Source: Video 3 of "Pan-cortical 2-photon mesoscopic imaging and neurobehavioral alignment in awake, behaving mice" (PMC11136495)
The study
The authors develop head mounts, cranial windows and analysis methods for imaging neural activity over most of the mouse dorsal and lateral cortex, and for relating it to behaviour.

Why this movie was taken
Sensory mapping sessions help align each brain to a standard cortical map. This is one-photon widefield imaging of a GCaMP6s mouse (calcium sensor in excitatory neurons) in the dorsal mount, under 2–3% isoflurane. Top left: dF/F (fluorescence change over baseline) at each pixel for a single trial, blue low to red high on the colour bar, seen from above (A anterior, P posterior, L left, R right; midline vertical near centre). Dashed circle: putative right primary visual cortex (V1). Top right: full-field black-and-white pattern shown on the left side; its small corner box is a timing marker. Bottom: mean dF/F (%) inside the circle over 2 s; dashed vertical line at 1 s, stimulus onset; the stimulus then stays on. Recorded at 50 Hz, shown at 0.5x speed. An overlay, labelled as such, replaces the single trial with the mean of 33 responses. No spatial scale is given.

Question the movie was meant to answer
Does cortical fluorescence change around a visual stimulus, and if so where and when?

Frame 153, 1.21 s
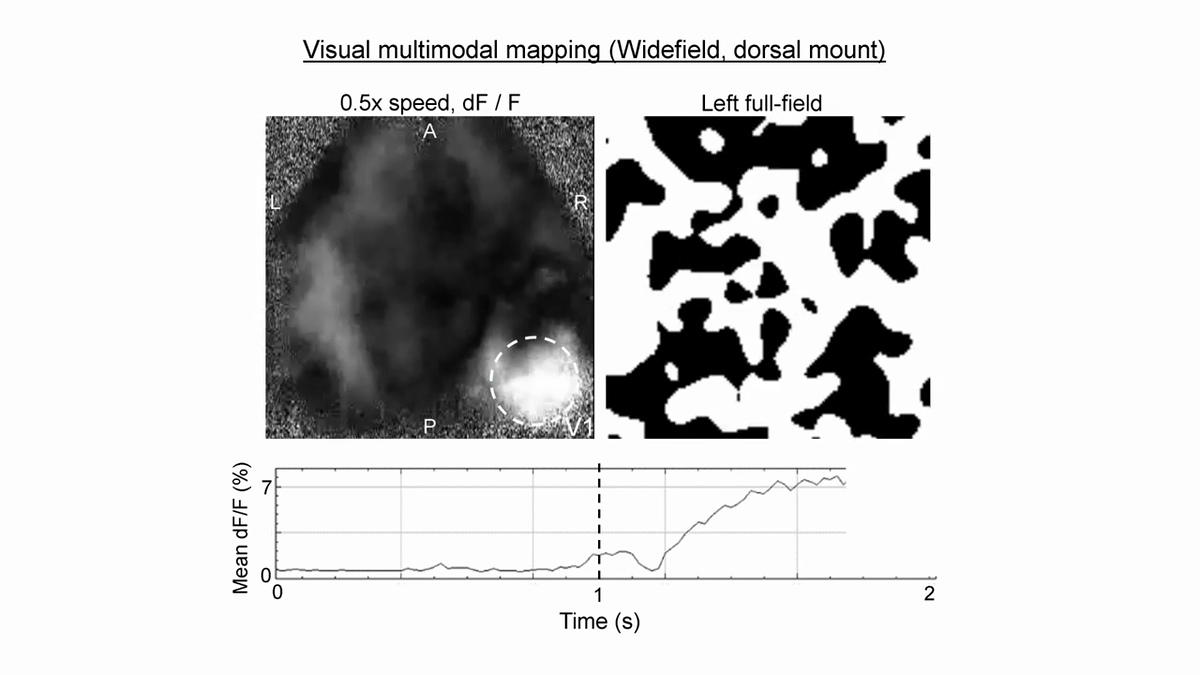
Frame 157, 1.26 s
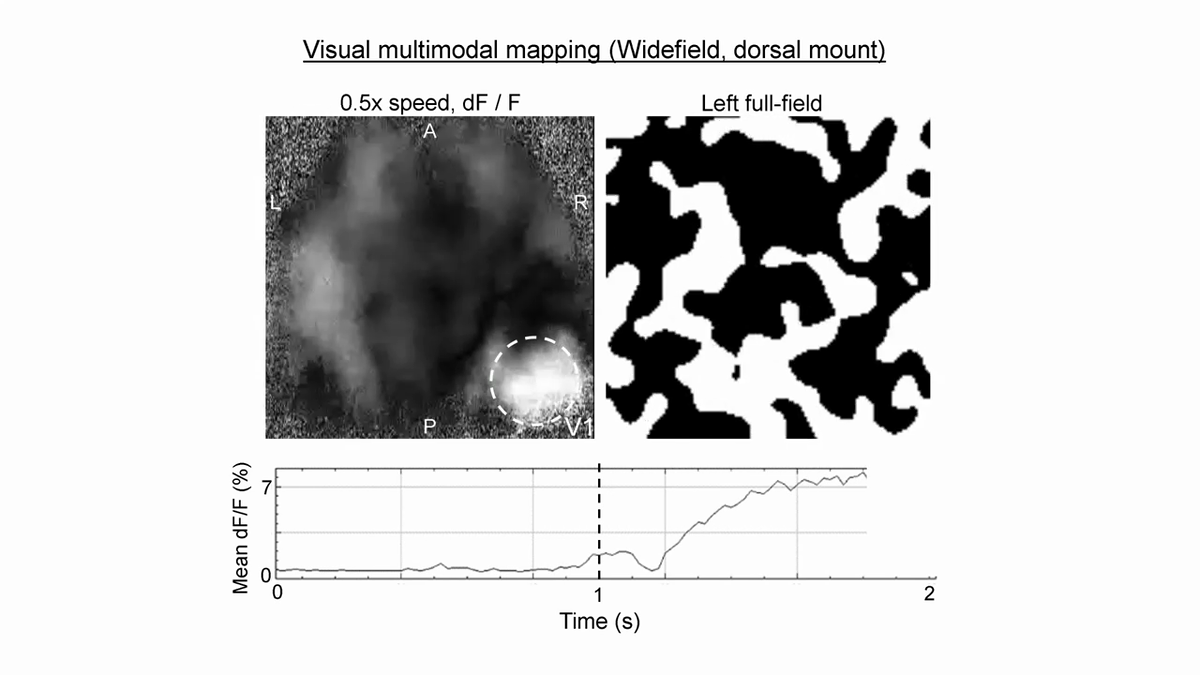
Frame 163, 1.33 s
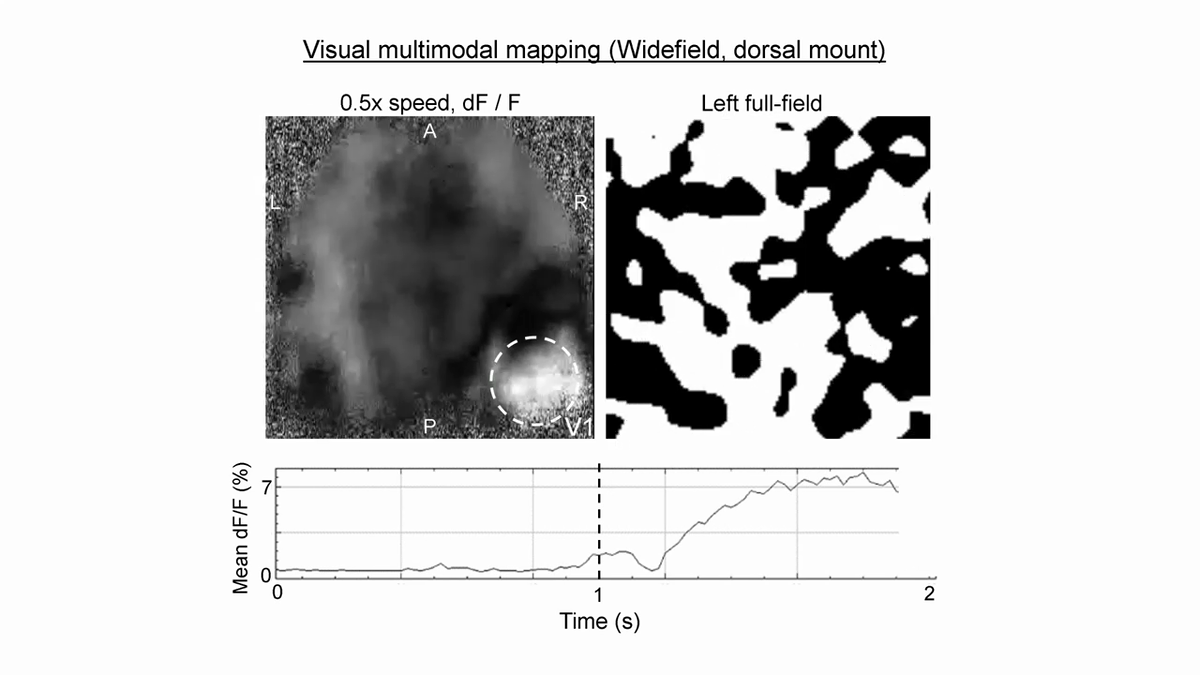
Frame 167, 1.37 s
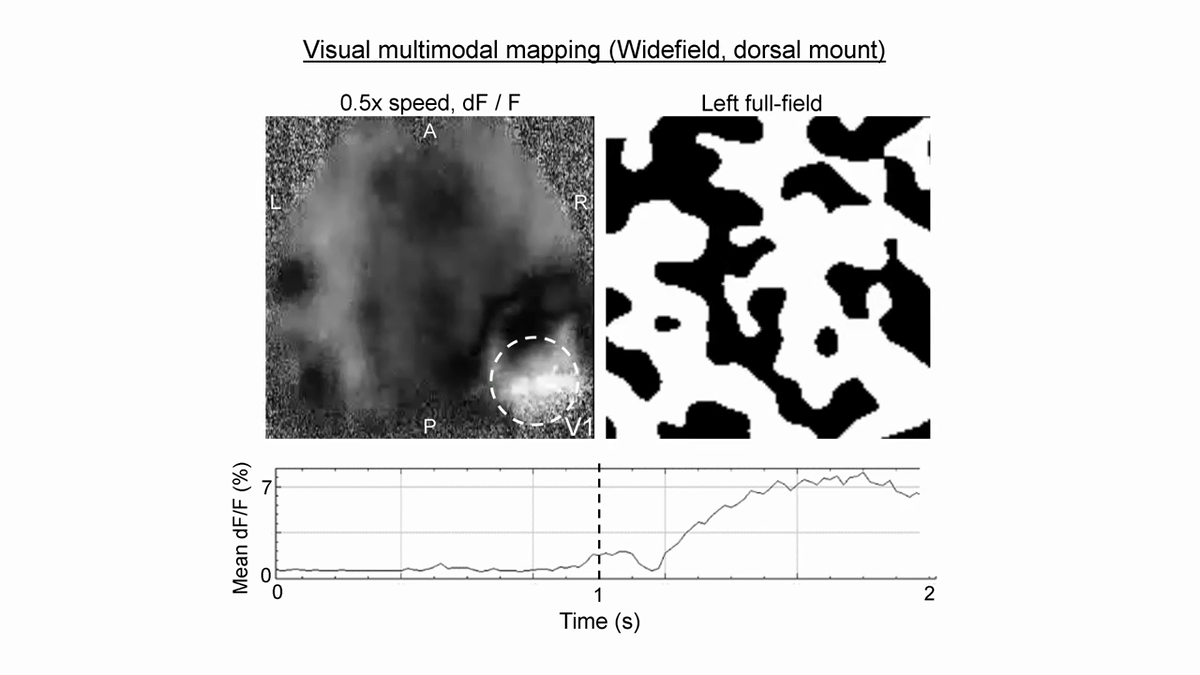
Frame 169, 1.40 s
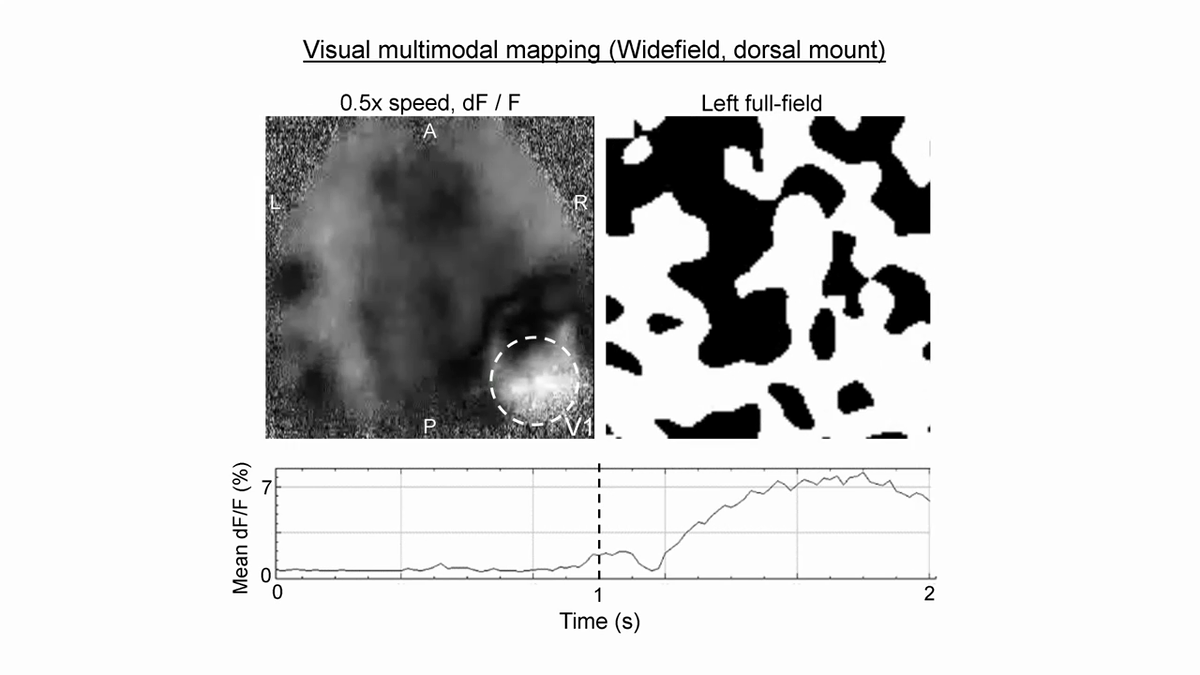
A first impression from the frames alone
V1's late fall coincides with a broad change over the rest of the cortex, separated from V1 by a moving near-zero contour. Frames: from about 1.80 s on the trial clock, V1 drops from about 8.1% to 5.9% dF/F with the stimulus still on. Over the same interval the frontal, central and left cortex brighten diffusely, and the near-zero band ahead of and medial to V1 widens and presses inward. Earlier, during V1's rise, a similar band had swept forward across V1. Inference: if the display shows unsigned size, the band is a zero crossing, and its forward then inward movement fits a local positive response on which a cortex-wide negative shift is later superimposed. The fall would then be partly shared, not V1 adaptation. Candidates are a network down state under isoflurane, delayed blood-volume absorption, or an illumination drift. If the outer cortex is instead rising, V1 and the rest diverge, which would be a different phenomenon.

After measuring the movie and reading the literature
Visual cortex fades as distant cortex changes too
In one anaesthetised trial the visual-cortex calcium signal fell while its stimulus stayed on and the displayed signal grew over most distant cortex, but the movie seems to hide whether that distant change was up or down, so a drop below baseline is likely rather than shown.

What is not available comes first: no signed trial, calcium-independent channel, blank trials or time course of all 33 responses. The sign and cause of the distant change are therefore inferences.

What is seen, in one trial of one mouse: the V1 trace falls from 7.7 to 6.4% with the pattern still on, while 72 of 85 distant blocks brighten and 7 darken. The change is frontal rather than uniform, and one lateral spot goes the other way. The dark minimum beside V1 moves inward on 16 of 16 lines, although four large jumps may be a switch between lines. The dark area does not widen overall; it shrinks.

Does brighter mean up or down? The display probably shows size without sign. Pixels referenced to their pre-stimulus median should sit at the floor half the time if negatives were clipped, and only 3.7% of brain pixels do. The late map is inversely related to the signed 33-trial mean, more strongly than in 99.5% of spatially matched surrogates, with frontal cortex slightly negative in that mean. This favours a drop. But the late change alone shows no significant relation, the relation disappears within positive or negative areas, and 38 of 42 blocks with positive mean also brighten. My contour-based sign reconstruction agrees, yet recovered only 64-94% of signs in four synthetic tests and put left V1 on the wrong side of its mean. Contour-shape fits did not decide. I put a mainly negative distant change at about 60%.

Was V1's fall shared? The distant mean could account for two thirds, mirror V1 for under a third; the distant change begins earlier and does not oppose V1 frame by frame. A local V1 decline is not excluded.

The combination appears in 0 of 3 other dF/F movies; in the whisker movie from the same mouse and day distant cortex dims instead, while the side-mount visual movie is mixed. This looks like a feature of this trial, not a reproducible response.

Known biology is enough. Stimulus responses under deep isoflurane vary with cortex-wide slow waves, and gratings move widefield fluorescence through blood absorption even with GFP. Lateral activity before stimulus onset tilts me toward network state, untested. The authors' text and Figures 1-3 and both Figure 1 supplements do not report it. The useful lesson is that a brightening region in this movie should not be read as activation without its sign.

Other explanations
Sign alternatives, to total about 40%: distant cortex positive while V1 falls, 25% (fits simple brightening and failure of the change-versus-mean test; against: inverse late map); mixed signs in different regions, 10% (fits the opposite left lateral spot and positive left V1 mean); clipped display with a true trough around V1, 5% (against; kink test undecided). Causes, untested: isoflurane state change, for: a bilateral lateral event at 0.9-1.0 s, before onset, heterogeneous pattern; against: no electrical or repeat-trial record. Blood absorption, for: single 470 nm colour and grating-evoked GFP signals in V1 and anterior cingulate; against: growth over about 0.2 s and focal opposite spots, not decisive. Illumination drift, unlikely: regional change differs about ten-fold with one reversal. Local V1 decay or adaptation: not excluded; mirror V1 and frame-wise correlations favour some local fall.

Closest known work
Nearest, PMC9722264 (opened in passages): mice under deep isoflurane, visual and tactile stimuli, cortex-wide calcium slow waves with refractory periods. Same anaesthetic and state-dependent variability; I did not find this late distant change or V1 fall in the passages read. PMC12119086 (opened): widefield GFP responses to gratings across dorsal cortex from haemodynamic occlusion; same optical confound, behaving mice, no calcium sensor. PMC7835516 (opened in passages): isoflurane burst suppression in rats with fast cortex-wide spread; different species, thalamic focus. PMC11002944 (opened in passages): activation then depression in Thy1-GCaMP6s visual cortex, with haemodynamics; electrical stimulation in addition to vision, local window. PMC3504086 (not opened, opening lines): sensory-evoked bursts in mouse visual cortex under isoflurane. Left as new: only this one trial's timing and spatial pattern, with unknown sign and cause.

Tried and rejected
Sign reconstruction as proof: positive control too inaccurate. Contour kink fits: rectified model better in only 17/23, 14/24, 11/24, 12/21, 12/18, 11/22 profiles at successive times. Noise-corner test of absolute versus clipped display: inconclusive, pixel size and codec blur unknown. Late-change versus mean-map test: not significant. Frame-wise coupling with V1: none in the predicted direction. Time axis before frame 108 in a check was misread from the graph frame and not used. Repeated frames were removed.

